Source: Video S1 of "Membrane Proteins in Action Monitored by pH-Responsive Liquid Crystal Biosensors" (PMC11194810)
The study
The authors place purple membrane patches, isolated two-dimensional crystals of the light-driven proton pump bacteriorhodopsin in native lipids, on a pH-sensitive liquid crystal film, and ask whether the film can report the protein's activity. No living cells are filmed.

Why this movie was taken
It follows one sensor during illumination. The film is 5CB liquid crystal with 0.5 wt% PBA (a carboxylic acid), held in a copper TEM grid on silane-coated glass under pH 6.9 buffer (100-fold diluted PBS, 150 mM KCl) with 50 µg/mL purple membranes. Transmission polarizing microscopy, crossed polarizers, one panel, no fluorescent label: by design the film looks bright or coloured where liquid crystal molecules lie flat at the water surface (pH 6.9 or below) and dark where they stand upright (pH 7.0 or above). Film thickness and in-plane alignment also affect colour. Lamp at full power (2 mW/cm²), after 20 min at 1 mW/cm²; listed as 3 frames per minute, 20 frames. No clock or scale bar.

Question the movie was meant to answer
Does the appearance of the film change during illumination with purple membranes present, and if so, where and how?

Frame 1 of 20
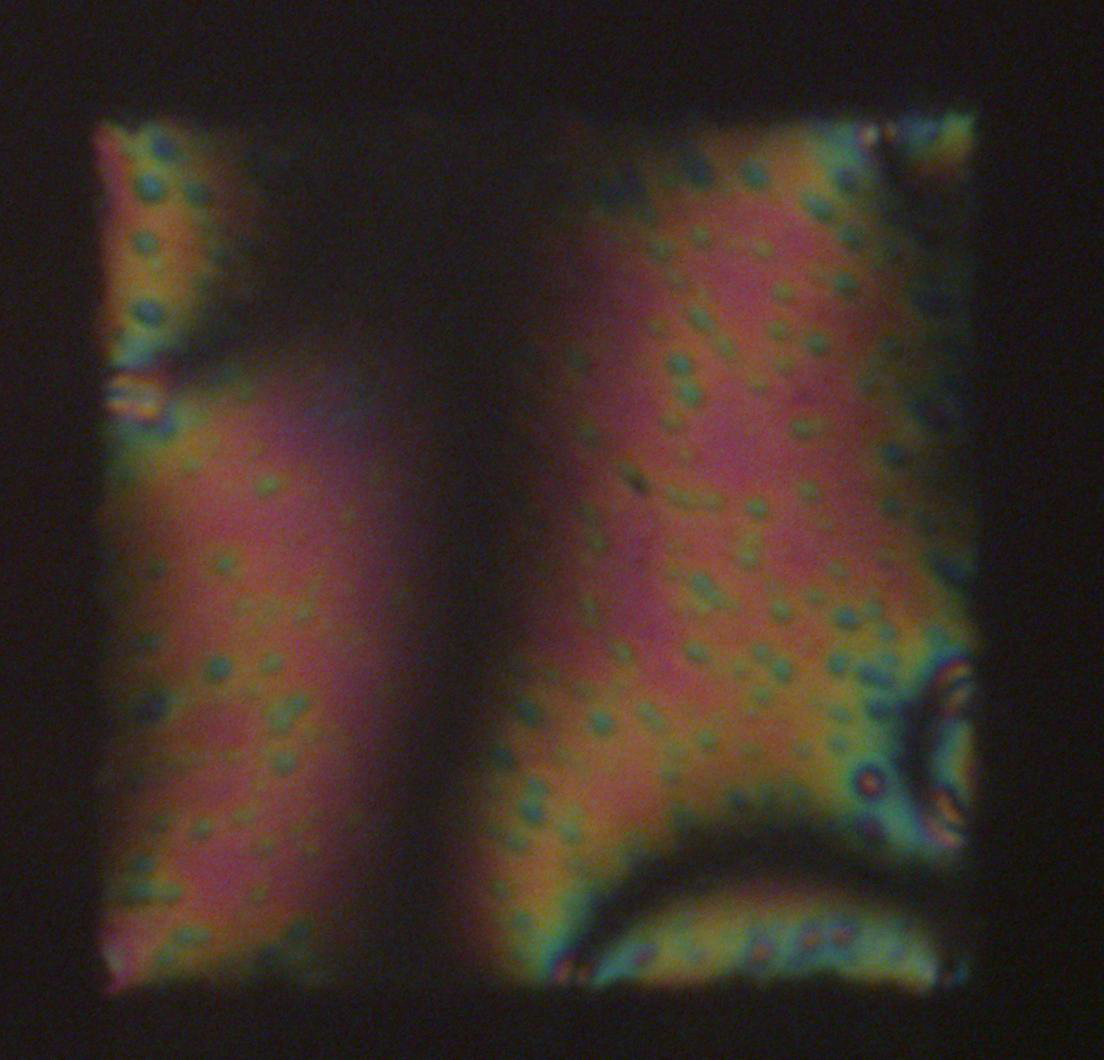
The bacteriorhodopsin in these purple membrane patches, originally from the archaeon Halobacterium salinarum, is a retinal-containing protein packed in trimers. Light isomerizes its retinal and drives a photocycle of roughly ten milliseconds that releases a proton on the extracellular face and takes one up on the cytoplasmic face. In a cell this charges the membrane for ATP synthesis; open patches enclose no compartment, so any lasting signal probably needs patches bound with a preferred orientation and protons held near the interface. The film senses this through PBA: its protonated acid lets 5CB lie flat, while deprotonated PBA gathers at the water surface and stands 5CB upright. The experiment asks whether pumping shifts that balance.

At present most of the 5CB appears to lie flat or tilted, since the film is birefringent across much of the grid square, as expected at pH 6.9. The broad dark bands converging on defects at the grid edges are probably flat 5CB aligned with a polarizer, so darkness alone does not show high pH. Scattered micrometre-scale spots differ in retardance from their surroundings; they may mark adsorbed membranes or local tilt, but nothing labels the protein. Twenty minutes of weaker light came first, so this is no dark baseline.

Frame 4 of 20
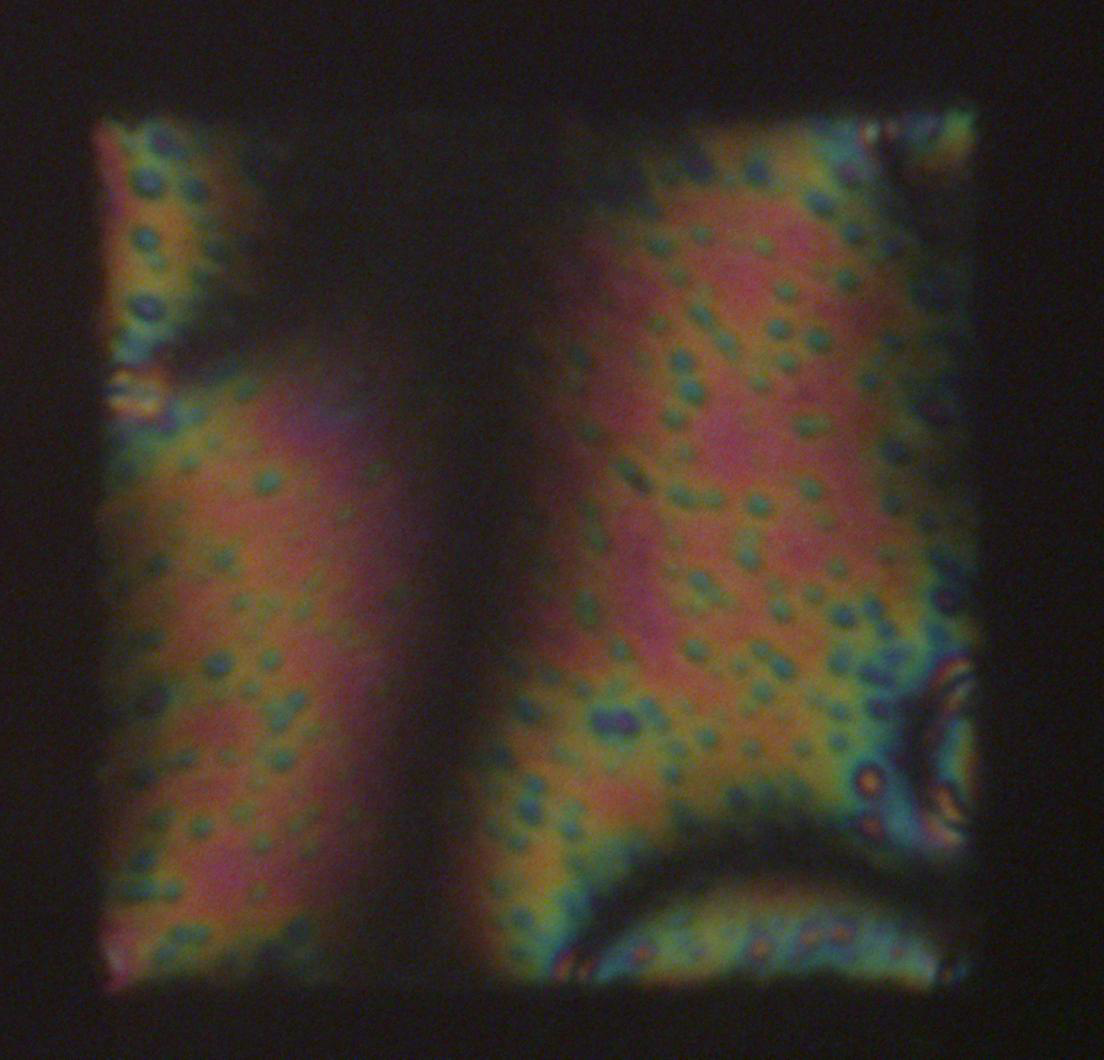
The film's optical retardance is probably falling, as expected if 5CB at the water surface begins to tilt upright where PBA loses protons. Over a minute, both the spots and the film between the dark bands shift along the interference-colour series, and more than half of this change comes in the first 20 seconds. The order of colours toward the spot centres fits decreasing retardance, though colour alone cannot prove it. Most spots keep their positions while their contrast strengthens, so the tilt is probably greatest there.

Two sites change faster. Between the first two frames one spot in the lower half of the film becomes a larger paired spot, and beside the right grid edge a spot appears where none was seen; both then persist. Membrane patches may have landed there, their lipids tilting the 5CB directly. If membranes sit at the spots, bacteriorhodopsin could be removing protons from the film side, but no label or orientation is shown. Lamp warming could lower 5CB's birefringence throughout and would fit the quick start, though uniform warming alone would not explain discrete spots. The broad dark bands barely move, which supports alignment rather than pH as their cause.

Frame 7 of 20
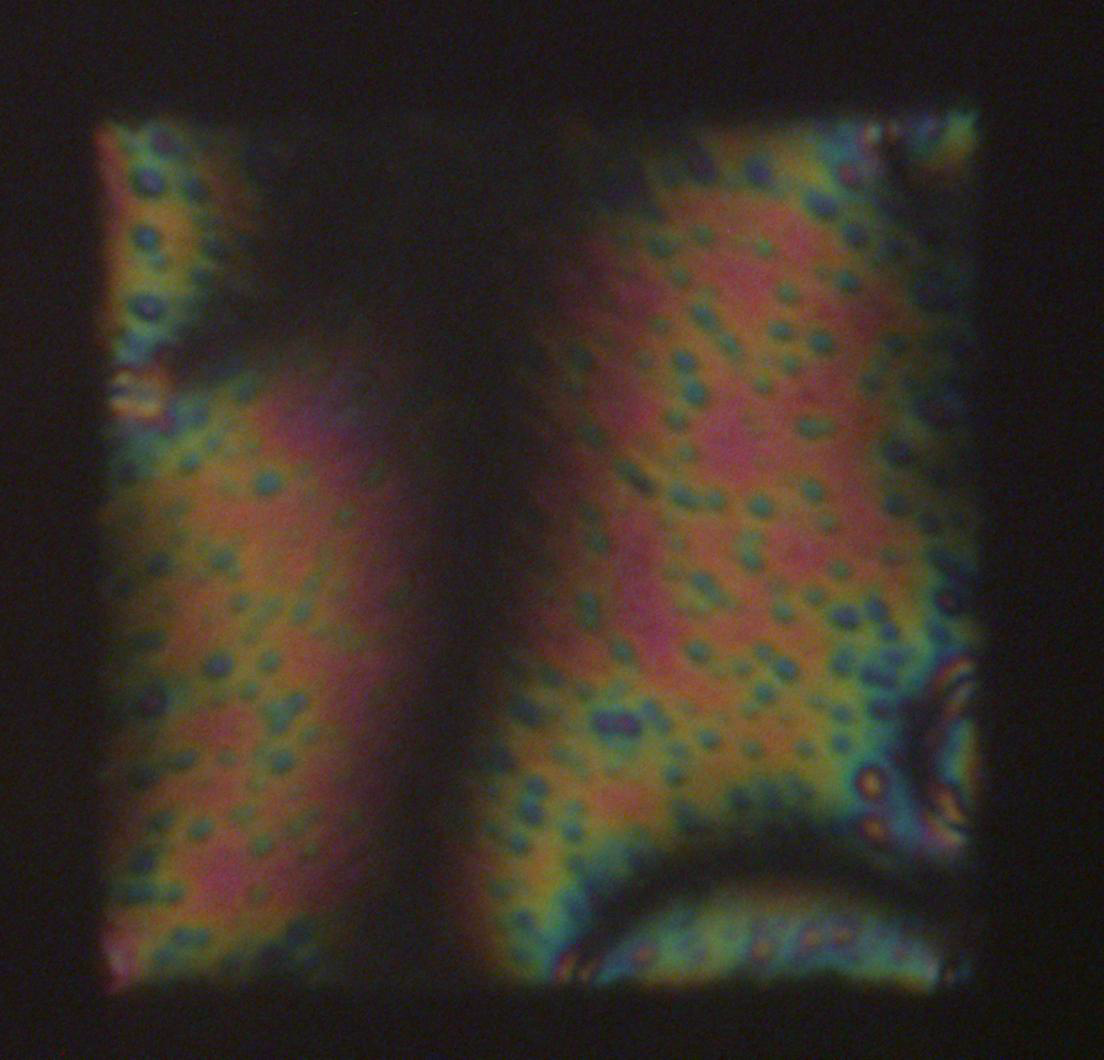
The film's response continues slowly: 5CB is probably still tilting upright at the spots, with no sign of a film-wide switch. Over roughly another minute, most spots persist while many of their centres move slightly further along the same colour series. The clearest case is the smaller spot beside the right-edge defect, whose centre reaches the order its larger neighbour already showed, as expected if retardance falls there. The film between spots shifts too, about twice as much in the left-hand domain as in the right, but proportionally less than the spot centres. That favours a local influence on top of any uniform warming.

The spots move only by a tiny fraction of their diameter, and the defects and edges of the grid move by a similar amount. The spots are therefore probably held in place on the film, with no resolvable flow carrying them. The paired spot stays paired and the spot by the right edge remains, so their earlier appearance was not transient. If these spots are membranes, local deprotonation of PBA by bacteriorhodopsin could explain the gradual change, but slow lipid or membrane adsorption would look similar, and no dark control is shown here.

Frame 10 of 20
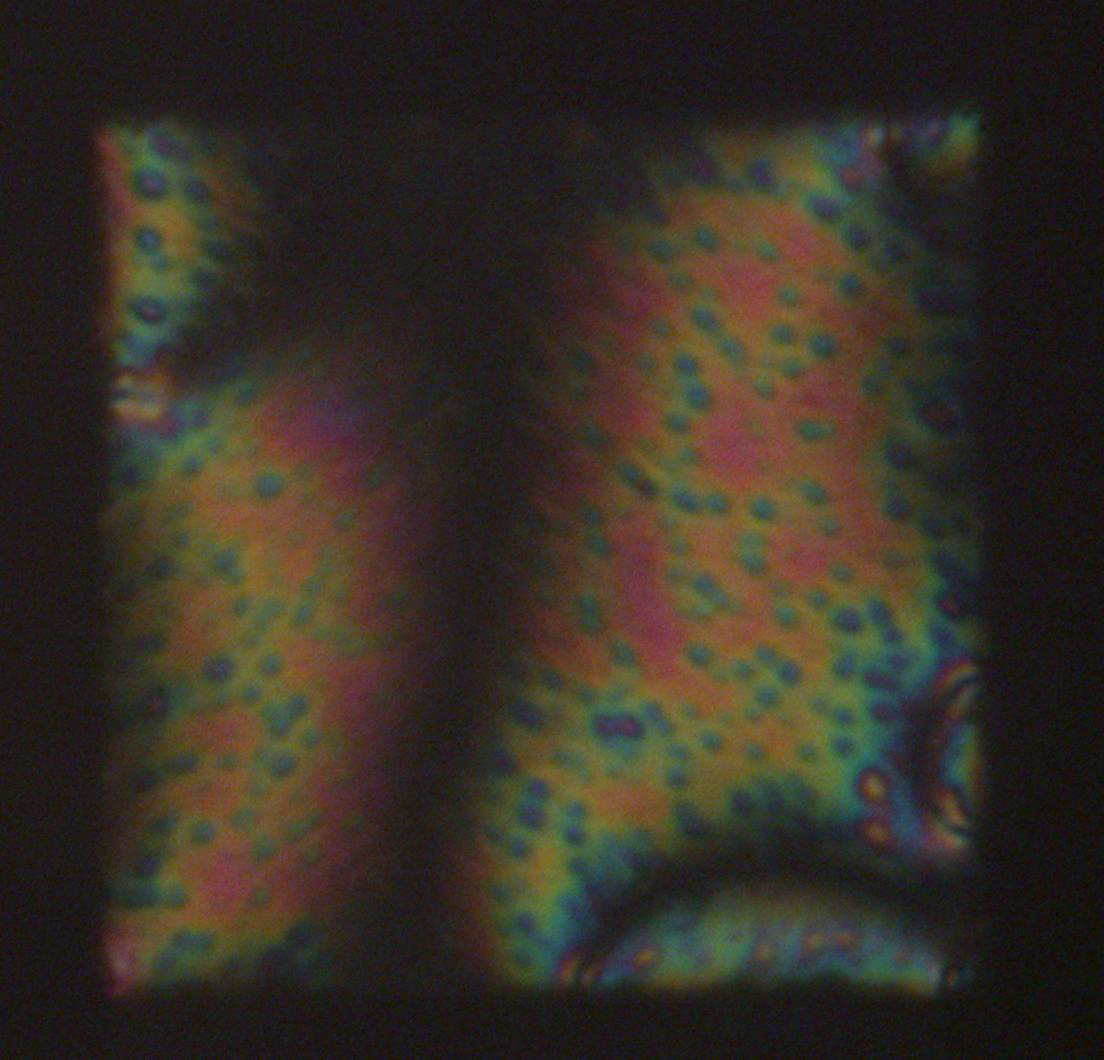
The 5CB is probably tilting further upright both at the spots and between them, while the film as a whole does not switch to dark. Over this minute the film between spots shifts further along the colour series than in the minute before, in the left-hand and right-hand domains alike. In the pocket below the curved dark band, several spot centres also advance. The same sequence runs from background to spot in each region, so the spots probably each remove some retardance, and centres furthest along lie where the surrounding film already has less. Edge spots therefore need not contain more active bacteriorhodopsin.

The dark bands hold, and the paired spot persists without obvious new landings or mergers. A change shared by spots and background means something acts across the interface as well as at discrete sites: PBA losing protons more widely, lipid spreading from the spots, or gentle warming. Slow, local proton removal remains possible, but so does continuing lipid adsorption. In other 5CB films, lipid vesicles fusing at the water surface first make separate upright islands that grow as more lipid arrives (PMC13143827).

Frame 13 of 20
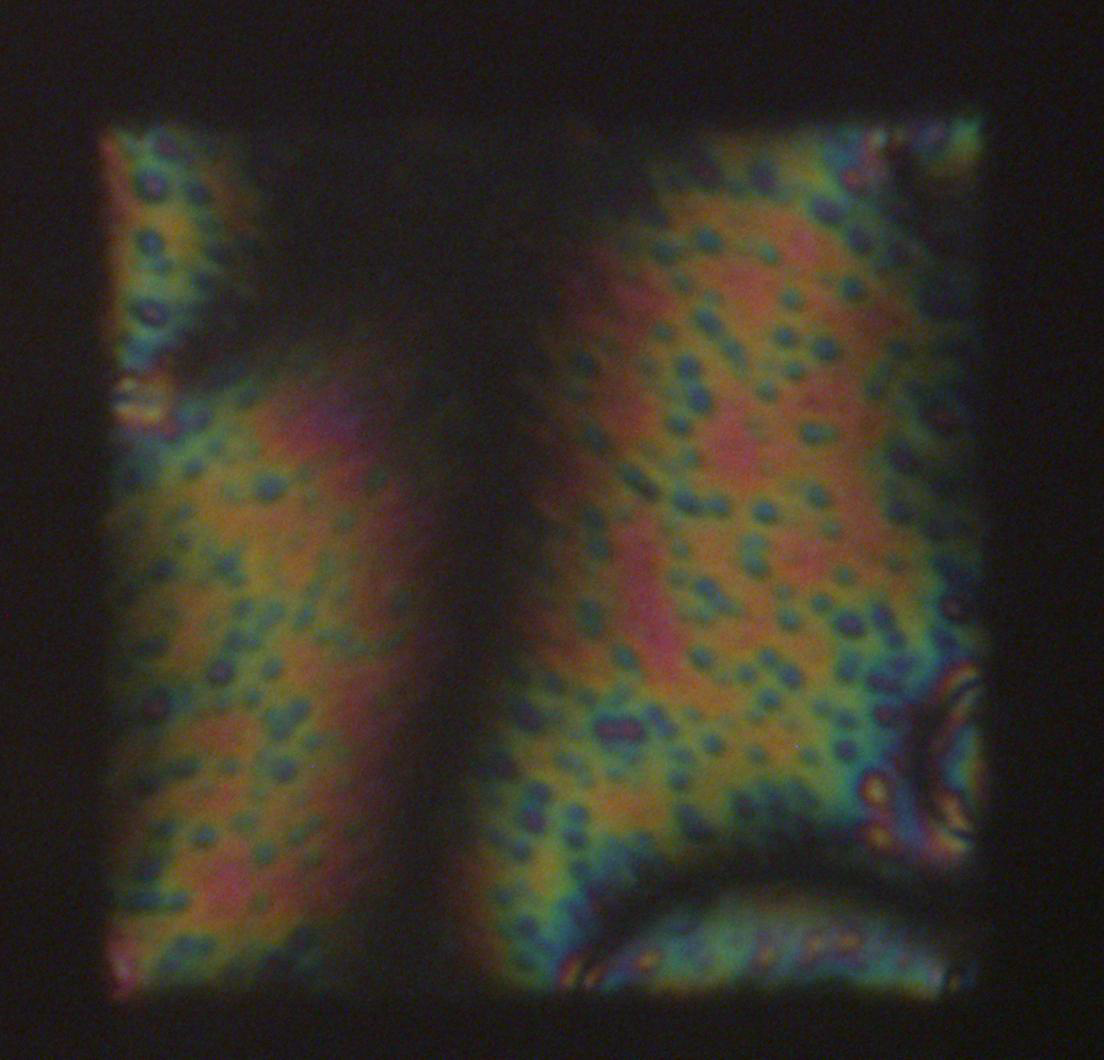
The 5CB probably continues to tilt upright slowly, at the spots and between them. The film between spots moves further along the colour series at about the pace of the previous minute, in both domains and in the direction that fits falling retardance. Several spot centres in the left-hand domain and near the right-edge defect also advance. The left lobe of the paired spot catches up with the right one, and the two remain distinct. The broad dark bands keep their overall layout.

A second local step interrupts this gradual course: in the middle of the left-hand domain, a close pair of spots stands out within 20 seconds in film that had been nearly uniform, and then stays. A membrane fragment probably landed or lipid spread there, because gradual proton removal by patches already in place would not be expected to act so abruptly.

If bacteriorhodopsin is removing protons from the film side, loss of PBA protons could be extending beyond the membranes, although buffer would oppose a lasting pH gradient. Dispersed lipid, small membrane fragments or gentle lamp warming could also lower the background retardance, so the shared change does not identify pumping as the cause.

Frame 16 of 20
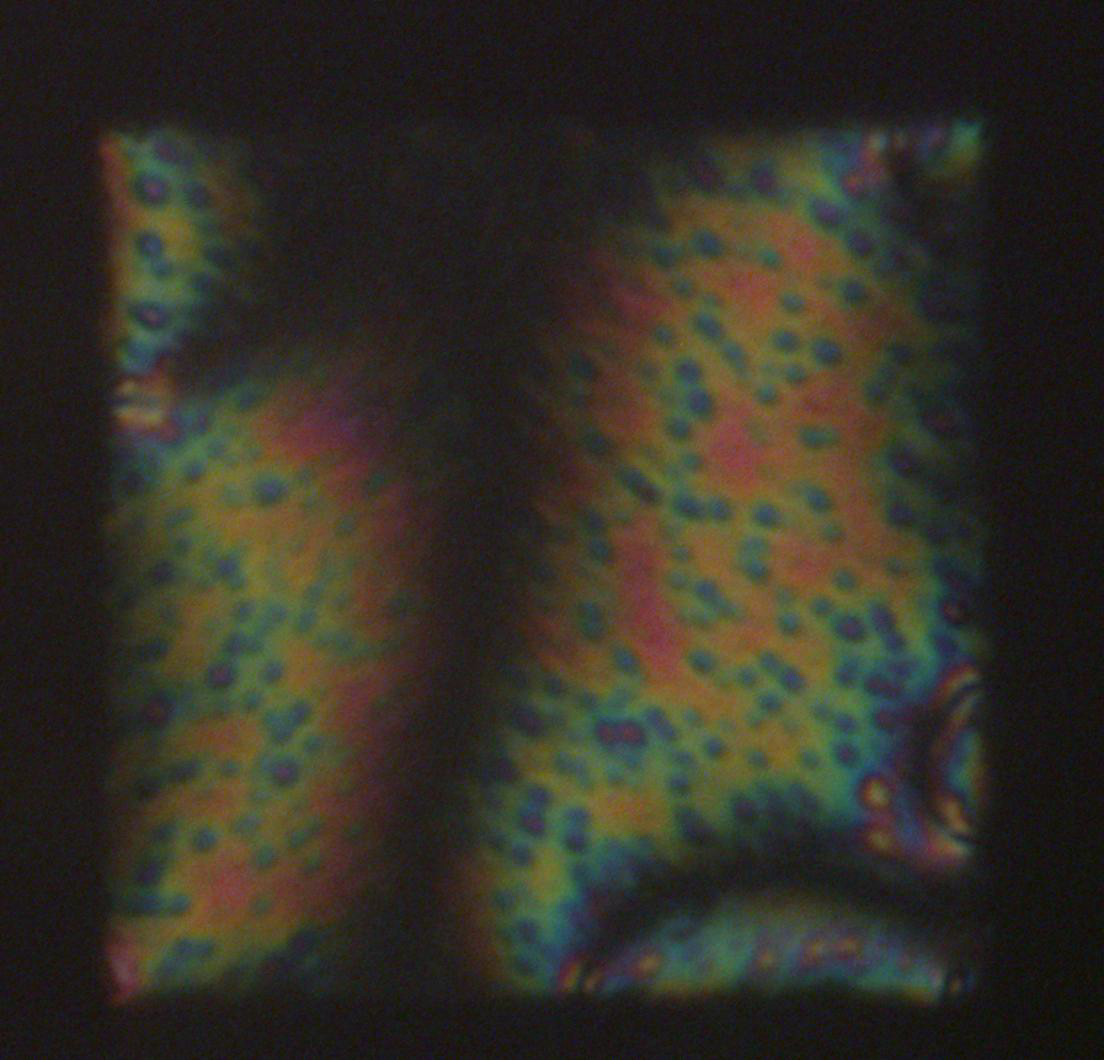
The film is still changing at nearly the same pace: 5CB probably keeps tilting upright at the spots and between them, with no sign of a balance yet. In the left-hand domain the film between spots moves further in the direction that fits falling retardance, and the right-hand domain follows somewhat more slowly than in the previous minute. Spot centres advance as well, while most spots keep their positions, with no clear new landing or merger. The two lobes of the paired spot remain distinct.

Bacteriorhodopsin can cycle many times per second, so the slowness probably reflects buffering, PBA redistribution or lipid adsorption rather than the photocycle itself. A steady drift under constant light fits a process that accumulates, such as protons slowly lost from PBA or lipid slowly added. Phosphate should carry protons over a few micrometres in well under a second, so spots this sharp and lasting more likely mark material held at the interface than free pH gradients in the buffer. Pumping could still maintain a shift there.

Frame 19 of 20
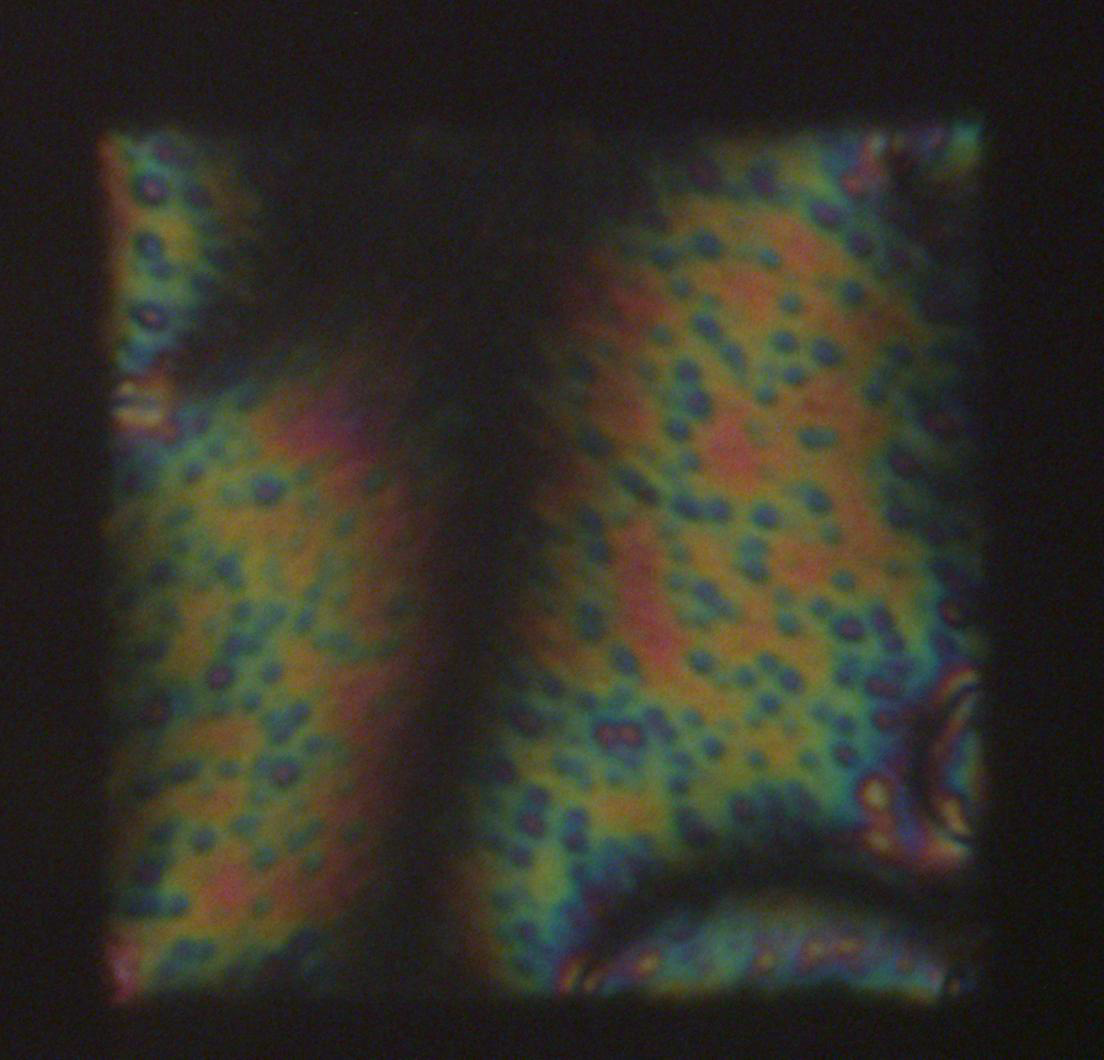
The film has not settled: 5CB is probably still tilting upright, both at the spots and between them. Over this minute the spots keep their positions, but the film between them moves along the colour series about as fast as in the minute before, and in the right-hand domain slightly faster. The centres of the paired spot and of several spots in the left-hand domain advance beyond the order they had reached. The film's sharpness stays steady, so focus does not readily explain this. The dark bands hold.

A continuing drift under constant light fits two accounts. Bacteriorhodopsin pumping could be removing protons faster than they return through the buffer around the open patch edges, with PBA responding slowly. For PBA to lose protons, more patches would need their cytoplasmic, proton-uptake face toward the film, which is not shown here. Alternatively, lipid or membrane adsorption is still adding material that favours upright 5CB. Switching off the lamp should separate them: a pumping effect should relax, while adsorbed lipid should keep 5CB tilted. The film between spots never goes dark, so there is no film-wide switch.

